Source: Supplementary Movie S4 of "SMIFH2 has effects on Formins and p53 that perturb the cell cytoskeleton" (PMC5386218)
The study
The authors treat cultured mammalian cells with SMIFH2, a small molecule used to block Formins (proteins that polymerize actin), and follow the cytoskeleton, Golgi complex, cell movement and the protein p53 over time.

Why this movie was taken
It compares living U2OS human cells with and without p53 knockdown during SMIFH2 treatment (25 µM is the paper's standard dose). Three panels, left to right: shControl, shp53 #1 and shp53 #2 (two different shRNAs against p53). The cells express EGFP-LifeAct, which labels F-actin and is shown here in grey, and mCherry-α-Tubulin, which is not shown in this movie. Cells sit on gelatin-coated glass-bottom dishes. Each frame is a single basal confocal section with a widened pinhole, taken every 20 min; the methods describe correction for bleaching and minor drift. The printed clock runs from 00:00 to 20:00 (hours:minutes) over 61 frames. The exact moment of SMIFH2 addition relative to the clock is not stated. Scale bar 20 µm.

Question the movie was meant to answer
How do the actin cytoskeleton and the cell edges behave over time in SMIFH2, and does this depend on p53?

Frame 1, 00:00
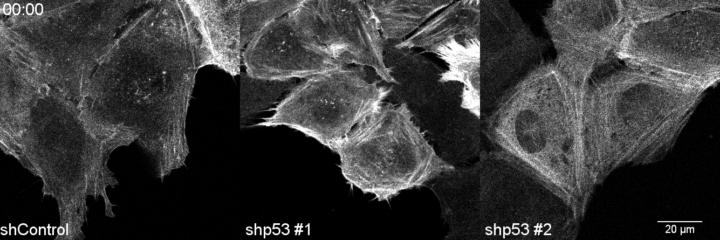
These U2OS cells hold their flat shape with an F-actin network, which LifeAct reports here. Formins stay on the growing ends of filaments and build long, unbranched actin, the raw material for stress fibres and filopodia. Arp2/3 builds the branched actin of lamellipodia, and myosin II pulls bundles tight against adhesions on the gelatin. SMIFH2 blocks the formin FH2 domain, although later work found that it also inhibits some myosins, so lost tension need not mean formin loss alone. p53 is mainly a stress-responsive transcription factor; the two shRNAs test whether the actin and edge response depends on it.

At this point the cells in all three panels are spread, attached and under tension. Stress fibres run through many of them, and in shp53 #1 a thick bundle lines the inward-curved free edge of one cell, as expected where contractile actin spans between adhesions. Short spikes at free edges are filopodia or retraction fibres; a single frame cannot say which. Small actin puncta near the cell centres may be actin on internal membranes. Brightness differs greatly between neighbours, probably through LifeAct expression, so it is a poor measure of actin content between cells. There is no obvious actin collapse yet, but since the time of drug addition is unstated, this may not be an untreated baseline.

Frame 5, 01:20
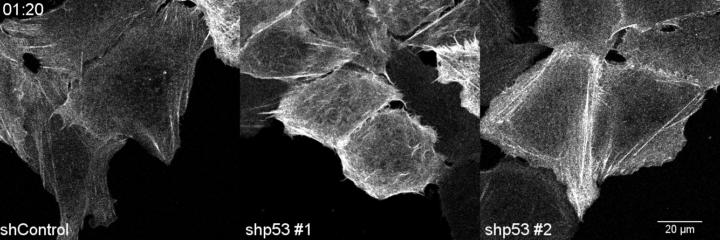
The cells are rebuilding their actin while staying attached, and actin is redistributing rather than simply being lost. In shp53 #1, the upper central cell loses its long, aligned fibres by 00:40, but the lower one keeps a strong bundle facing its partner until 01:00 and loses it by 01:20. Both fill with a mesh of short, curved bundles, and the lower cell's thin spikes at the free edge shrink away as well. That fits blocked formin elongation, with Arp2/3 and crosslinkers probably organising what remains; reduced myosin tension could look similar. In shp53 #2, by contrast, stress fibres gather into strong bundles along the cell sides, so contractility persists there. Thin actin-rich margins spread beyond these bundles, probably branched lamellipodial actin.

Neighbours also shift against each other: a gap opens by 00:20 in shp53 #2 and then partly closes, while one in shControl appears by 00:40 and enlarges. The shControl cell keeps its side fibres as its lower edge narrows to a point.

The fading central puncta and nuclear shadows may reflect a focal plane closer to the substrate. The two knockdowns differ from each other, so no p53 effect can be read yet.

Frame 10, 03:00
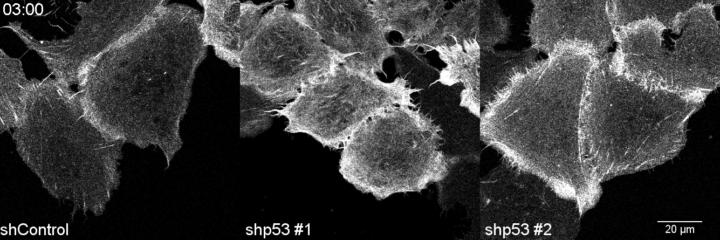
The stress-fibre system is now being dismantled in all three panels, and actin is moving into the cell margins. In shp53 #2 the thick side bundles weaken from about 02:00, and the one along the shared border is gone by about 02:40. Its persistence, noted earlier, was therefore a delay, not resistance. A fringe of short, actin-rich spikes replaces the bundles, with little edge retreat on the outer left flank, so some spikes may be filopodia built without SMIFH2-sensitive formins. In shControl, long fibres thin to short remnants, and the right cell instead raises a broad, smooth actin band where it meets its upper neighbour, probably the branched actin of a lamellipodial sheet.

As tension-bearing cables are lost, shape changes: the lower shControl cell pulls in its long tail and becomes rounder. Its neighbours separate along an elongating gap, leaving thin tethers, and a wider bare area above them is crossed by branched strands, probably retraction fibres of another control cell. In shp53 #1 an upper cell also rounds and loses aligned fibres.

Control and both knockdowns lose fibres alike, so p53 is not visibly required for that; the margins, smooth in control and spiky in the knockdowns, begin to differ.

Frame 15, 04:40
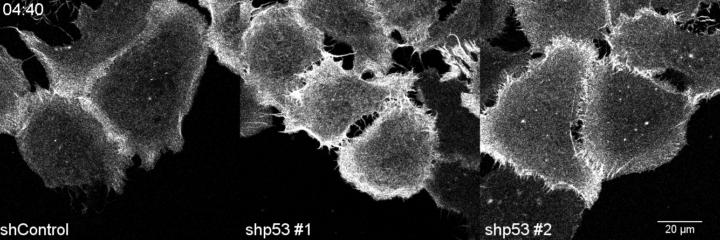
The cells have now lost nearly all their central stress fibres, and their F-actin sits mostly at the margins, but in different forms. In shControl, the right cell carries a broad, smooth actin band along its cell borders, and this band spreads over the upper neighbour, as a lamellipodial sheet would. In both knockdowns the rim is narrow and bristles with spikes. In shp53 #2, the last long fibres shorten to rods by about 03:40 and mostly to compact puncta by 04:40, possibly collapsed bundle remnants or actin on internal membranes. In shp53 #1, the mesh of curved bundles fades into a diffuse signal.

Cell contacts now fail locally. The two central shp53 #1 cells part at a small hole by 03:20, which lengthens steadily while thin actin strands still bridge it. These are probably retraction fibres held at surviving adhesions, so at least this subset of spikes need not be newly built filopodia. The shared border in shp53 #2 opens less, and a gap with an upper neighbour opens from 03:20, then narrows. In shControl, the lower cell withdraws its tip and rounds, leaving faint strands, so residual cortical contraction or weakening adhesion probably drives retreat.

Fibre loss again occurs with or without p53 knockdown; broad sheets are seen only in the control, though in few cells.

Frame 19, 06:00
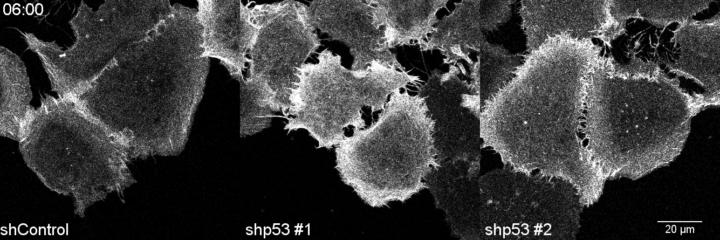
With their central stress fibres gone, the cells now change mainly at their edges, where local adhesion and residual contraction decide whether a margin holds or withdraws. In shp53 #2, the upper right neighbour retreats quickly: small openings already present along its upper side merge by 05:20 into one that reaches roughly 350 µm² by 06:00, thinning the strip of cell below it. Branched actin strands remain across the bare area, almost certainly retraction fibres pinned at old adhesions, so substrate attachment outlasts the withdrawing cell body. Cortical myosin could drive this, or the thin margin could simply be losing its grip.

Small gaps crossed by actin strands persist between the shp53 #2 and shp53 #1 pairs. The upper shControl border stays closed: its broad actin band narrows to a bright line with small ruffle loops, probably as the overlapping sheet folds back.

Retreat is not one-way. The right shControl cell spreads its outer margin as a broad, smooth sheet, and the lower one pushes its ragged lower edge back out, both probably with Arp2/3-built actin. The right shp53 #2 cell also begins to advance its outer margin. One strongly retracting neighbour does not establish a p53 effect.

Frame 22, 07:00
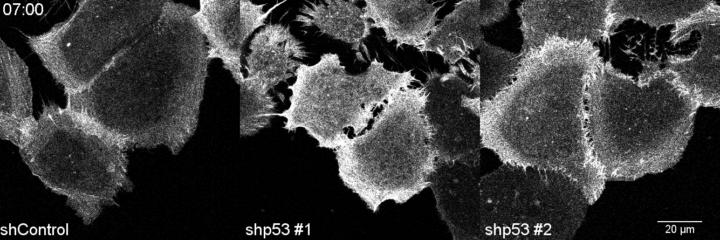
Cell-cell cohesion now fails fastest among the upper shp53 #1 neighbours, while margins elsewhere still advance. The upper left neighbour pulls away from the central cell from 06:20 and shrinks to a small, rounded footprint by 07:00, ringed by radial actin spikes. A cell above also contracts and gains spikes, so the gap between them widens into bare substrate crossed by strands. These spikes are probably retraction fibres, left as residual cortical tension pulls the bodies inward faster than old adhesions release. Mitotic rounding could look similar, but two neighbours shrinking together makes it a less likely explanation for both.

Gaps can also refill. The hole between the central shp53 #1 cells enlarges until 06:40, then narrows to a string of pores by 07:00 as an actin-rich margin spreads into it, probably Arp2/3-driven. In shp53 #2, the shared border stays perforated while the right cell's upper edge indents and the opening above it is near its widest.

In shControl, the left cell lays a few parallel fibres along its gap-facing flank by 07:00, a first hint that linear actin is returning.

In this hour retreat is strongest in the knockdown panels, but neighbour-to-neighbour variation remains too large to assign it to p53.

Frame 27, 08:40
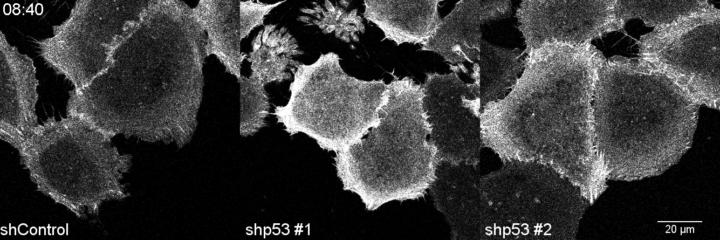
The cells are now re-spreading and closing their gaps faster than they open new ones, so the actin machinery that drives edges forward still works. In shp53 #2, the upper right neighbour pushes a broad, actin-rich sheet into the bare area from 07:20, and the indented cell below it extends its upper margin by 08:00. About two thirds of the opening fills, and pores along the shared border shrink. Arp2/3 probably drives this spreading. Fine, aligned bundles in the advancing sheet, like the fibres in the left shControl cell, suggest linear actin is returning. Declining drug could explain this: a review reports that intracellular SMIFH2 decays within 4–5 h (PMC10218792).

The central shp53 #1 pair likewise reseals, down to one or two pores by 08:00 and almost none by 08:40. Their two small upper neighbours do not recover: their basal footprints split into petal-like actin lobes, probably where adhesions hold while membrane between them withdraws.

In shControl, an irregular actin-rich fringe grows along the upper border, probably from overlapping, ruffling margins, while the lower cell retracts its tail. Protrusive sheets now appear in knockdown cells too, so any early control advantage in broad protrusion is not lasting.

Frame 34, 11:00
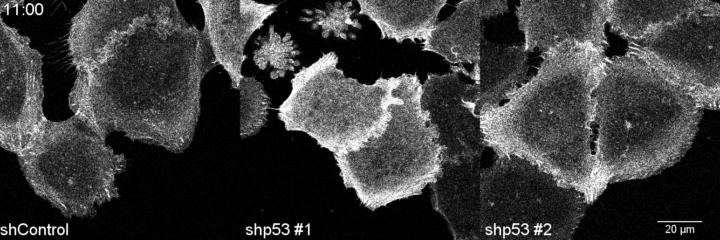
The cells are beginning to rebuild tension-bearing actin, strengthening the earlier hint that linear filaments return. In shControl, the left cell's flank fibres, faint and variable since 07:00, sharpen into straight parallel bundles from 10:20 to 11:00. The adjoining edges around the gap lose their raggedness and become a smooth inward arc, as expected when contractile actin pulls between adhesions. Fibres also stay aligned in the upper right shp53 #2 cell. Formin and myosin activity may be recovering as SMIFH2 loses potency, though cellular adaptation could look the same.

Returning tension may also reopen contacts: pores along the shared shp53 #2 border enlarge after 10:00. The upper shControl cell withdraws its pointed side, trailing retraction fibres, while the ruffled border creeps over it, probably because its neighbour overlaps it.

The two small shp53 #1 cells do not re-spread; their petals round into bulbs, possibly blebs. Four hours in this state makes normal mitosis unlikely. The central pair below them now overlaps along a thick, ruffled actin band. Fibre recovery occurs with and without p53 knockdown.

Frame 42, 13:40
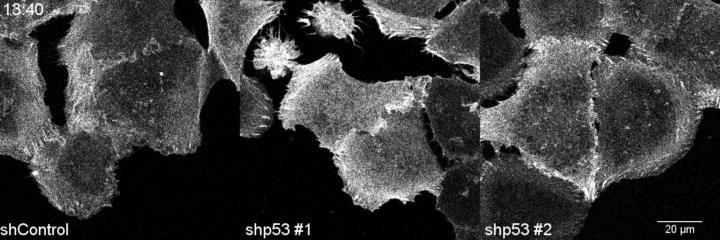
The cells keep rebuilding linear actin, and the two small shp53 #1 cells now reorganise theirs. From about 12:20 to 12:40 their bulbous lobes merge and give way to fine radial spikes, conspicuous on the upper cell by 13:40. These may be newly built filopodia, perhaps reflecting returning formin activity, or retraction fibres left by the shrinking lobes. Their footprints barely expand, so they are reorganising cortical actin rather than clearly re-spreading.

A shControl cell does re-spread: from 12:40 a bright, ruffled front enters the bare area at the upper left and narrows it. Fibres also gather along the right shControl cell's flank facing the gap, while the ruffled upper border fades and flattens. Short bundles strengthen at an shp53 #1 lower-left margin, probably at adhesions.

Cell borders remain dynamic. The thick actin band between the central shp53 #1 cells breaks into shifting tongues, probably overlapping ruffles, and thins. Their right side separates from a dim neighbour from 11:40, along a lengthening gap. In shp53 #2, the lower pores of the shared border close while others open nearer its upper end, so contact is exchanged rather than regained. Recovery still shows no consistent p53 dependence.

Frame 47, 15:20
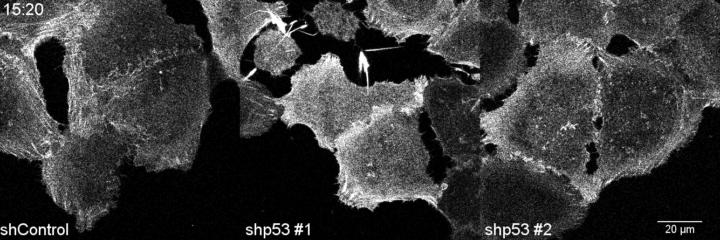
The larger cells keep regaining tension-bearing actin, while the two small shp53 #1 cells settle and draw out bright pieces. In shControl, long parallel fibres strengthen beside the gap, whose upper end closes into a smooth arc as the re-spreading cell crosses it. The central shp53 #1 cells form inward-curved free edges between pointed attachments, and the lower one gains a bundled rim, consistent with returning actomyosin tension.

The upper small cell loses most of its spikes by 14:00, as compact actin-rich bodies appear on two sides of it. The larger one extends long processes by 14:20, then barely changes. The other small cell smooths into a rounder, meshed footprint by 15:00–15:20, with bright fragments along its upper side. Tubulin, imaged in the same cells, is faintly present in the larger body, so it probably holds cytoplasm drawn out of the small cell rather than being stray debris.

Tension again accompanies separation: the lower shp53 #2 border pores reopen from 14:20 and merge into a larger hole by 15:00, and the shp53 #1 right-hand gap widens. Fragment-like bodies in one knockdown alone do not establish p53 dependence.

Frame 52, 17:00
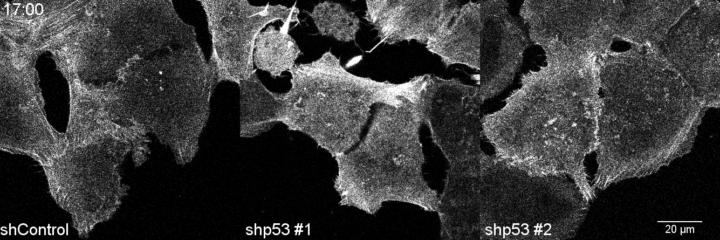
The cells now carry tension through their edges, and in shp53 #1 it coincides with another separation. The thick actin band between the central pair curls at 15:40 and thins away along most of the border by 16:00, consistent with an overlapping ruffle withdrawing. A slit then opens by 16:20 and runs along much of the border by 17:00, while the pair's upper margin becomes a smooth, actin-rich arc. Contractile pulling probably parts a contact no longer covered by overlap.

Tension is not rising everywhere: in shControl, fibres sharpen in the upper left, in the cell that re-spread there, but thin beside the gap, whose edge stays smooth. The ruffled border fades, and dark clefts show along it. In shp53 #2, the middle border pore seals and the lower one persists, so contacts there partly heal.

The compact shp53 #1 body bends, shifts and loses its long processes by 17:00, and a thin strand runs from it towards the upper small cell. It is therefore probably a tethered piece of that cell rather than inert debris or a free fragment. Contact behaviour still varies within each panel, without a clear p53 effect.

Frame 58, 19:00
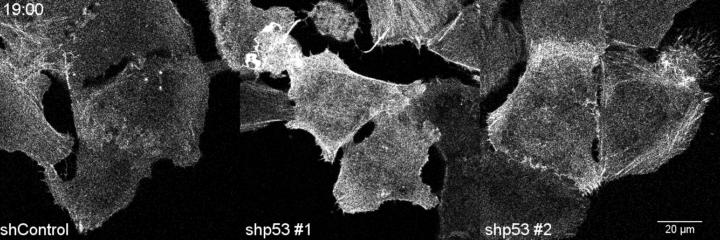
Restored tension is now reshaping whole cells and pulling neighbours apart, with and without p53 knockdown. In shControl, the left cell loses its hold on the lower cell from 17:40, so the closed gap lengthens into a cleft; the lower and right cells meanwhile spread into the notch between them. In shp53 #1, the upper central cell builds a straight actin bundle along the slit by 18:20. The slit then shortens to a hole as the contact partly reseals, but its lower end opens as the cell's corner draws to a point.

In shp53 #2, the upper right neighbour rounds up abruptly between 18:20 and 18:40. It leaves a field of radial retraction fibres and a compact, actin-rich ball roughly 15 µm across against the adjoining cell's edge; tubulin from the same cells fills this ball. Mitotic entry rounds cells and leaves such fibres (PMC9106588), so this may be mitosis rather than tension alone, but no spindle is resolved. The adjoining cell strengthens parallel bundles along its outer side.

The compact shp53 #1 body swings up beside the upper small cell and is lost from view by 18:20, consistent with a tether drawing it in. Bright lobes spread over the small upper left cell, either its own blebs or the second body merging with it.

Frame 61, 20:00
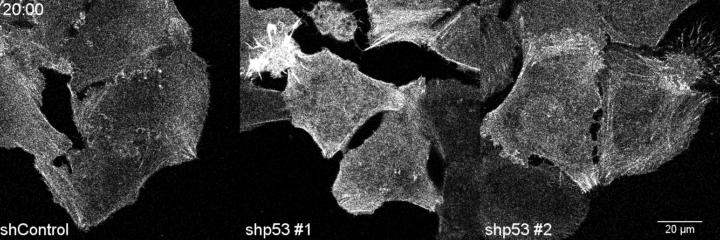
Regained tension now smooths free edges and strains contacts, and abrupt detachment occurs in control cells too. A bright shControl neighbour, still joined to the right cell by a thin bridge at 19:00, withdraws within 20 minutes and leaves spiky strands, much like the earlier shp53 #2 rounding; mitotic entry is again possible. The clefts along the upper shControl border narrow, while the outer notch smooths towards a pointed, bundled corner.

In shp53 #2, the neighbour's rounded body stays at the right cell's edge, and that cell's parallel fibres spread from its outer side towards the nucleus. Pores multiply along the shared border, and others open beside the lower neighbour from 19:40. The shp53 #1 hole lengthens back into a slit, so its reseal was temporary. The lobes on its small upper cell give way to splayed processes, possibly blebs collapsing into filopodia or retraction fibres.

Overall, stress fibres were lost and partly regained with and without p53, though timing varied. The clearest difference was early and at the edges: broad sheets in control, spiky rims in both knockdowns. These few cells cannot settle whether p53 causes it, and drug decline versus adaptation remains unresolved.

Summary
U2OS cells hold their shape by balancing actomyosin tension against adhesion to the gelatin and to neighbours. Formins elongate linear actin for stress fibres, while Arp2/3 builds the branched actin that pushes edges forward. Between 00:00 and 04:40, nearly all central stress fibres disappear in all three panels: the share of strongly aligned actin texture falls from 15–38% at 00:40 to 6–8% by 04:00. F-actin then sits at the margins, as broad, smooth sheets in shControl and as narrow, spiky rims in both knockdowns. Some edges withdraw, leaving probable retraction fibres, and gaps open between neighbours. By 08:40 many margins re-spread and several gaps close. Aligned fibres return in a shControl cell by about 07:00 and an shp53 #2 cell by 07:20, strengthen by 11:00, and by 20:00 smooth, inward-curved edges and bundles indicate partly restored tension. Recovery stays uneven: some contacts part again, and a cell each in shControl and shp53 #2 detaches abruptly after 18:20, possibly rounding for mitosis. Two small shp53 #1 cells never fully re-spread. SMIFH2 losing activity is a likely cause of recovery, since a review reports that it decays within cells in 4–5 h (PMC10218792), but adaptation could contribute. Reported myosin inhibition (PMC8121067) complicates assigning the early loss to formins.

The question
The movie answers the first part clearly: actin and edges change in phases, from fibre loss (00:00–04:40), through edge retreat and re-spreading (05:20–08:40), to partial fibre recovery with smoother edges (from 07:00, clearer by 11:00). On p53, it separates two things. Fibre loss and return occur in control and both knockdowns, so strong p53 dependence is unlikely there. Early protrusion does differ: from about 03:00 to 06:00 a control cell spreads broad lamellipodium-like sheets over a neighbour and across roughly 400 µm² of bare substrate, while knockdown rims are spiky. The authors' caption likewise says that lamellipodial protrusions are absent in both knockdowns. The contrast is not absolute: an shp53 #2 margin advances by about 220 µm² from 04:40 to 07:40, and ruffles overlap in shp53 #1 from 08:40. Few cells are shown, without a vehicle control or a knockdown measurement. SMIFH2 is itself reported to lower p53 (PMC10218792), which could make the control converge on the knockdowns. The drug-addition time is unstated, though microtubules of the same cells are still radial at 00:00 and rearranged by about 01:00, so 00:00 is probably close to it.

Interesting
First, contacts repeatedly open and reseal, as along the shp53 #2 border, where pores shrink (08:40), enlarge (11:00), shift along the border (13:40) and grow again (15:20, 20:00). Adhesion may persist between the pores while tension fluctuates. The reopening is clear, the cause uncertain. Imaging E- or N-cadherin with myosin II, and adding a ROCK inhibitor late, would test it.

Second, dense edge spikes appear in the knockdowns while control cells make sheets (04:40). Some spikes are probably retraction fibres; others may be filopodia built by Ena/VASP or SMIFH2-insensitive formins. Losing p53 might limit Arp2/3-driven sheets, or these few cells might simply differ. I am moderately sure of the contrast, unsure of its cause. Imaging Arp2/3, VASP and myosin X every few seconds in many cells, with p53 restored, would test it.

Third, two small shp53 #1 cells form petals (08:40), then bulbs and spikes, and draw out a compact actin-rich body that holds some tubulin, stays tethered and moves (14:00–18:00). A shControl cell that had also withdrawn re-spreads from 12:40, so such retreat can be reversible. Local toxicity or failed re-spreading could explain the difference. I am unsure. Membrane, DNA and caspase reporters, with z-stacks across many cells, could decide.

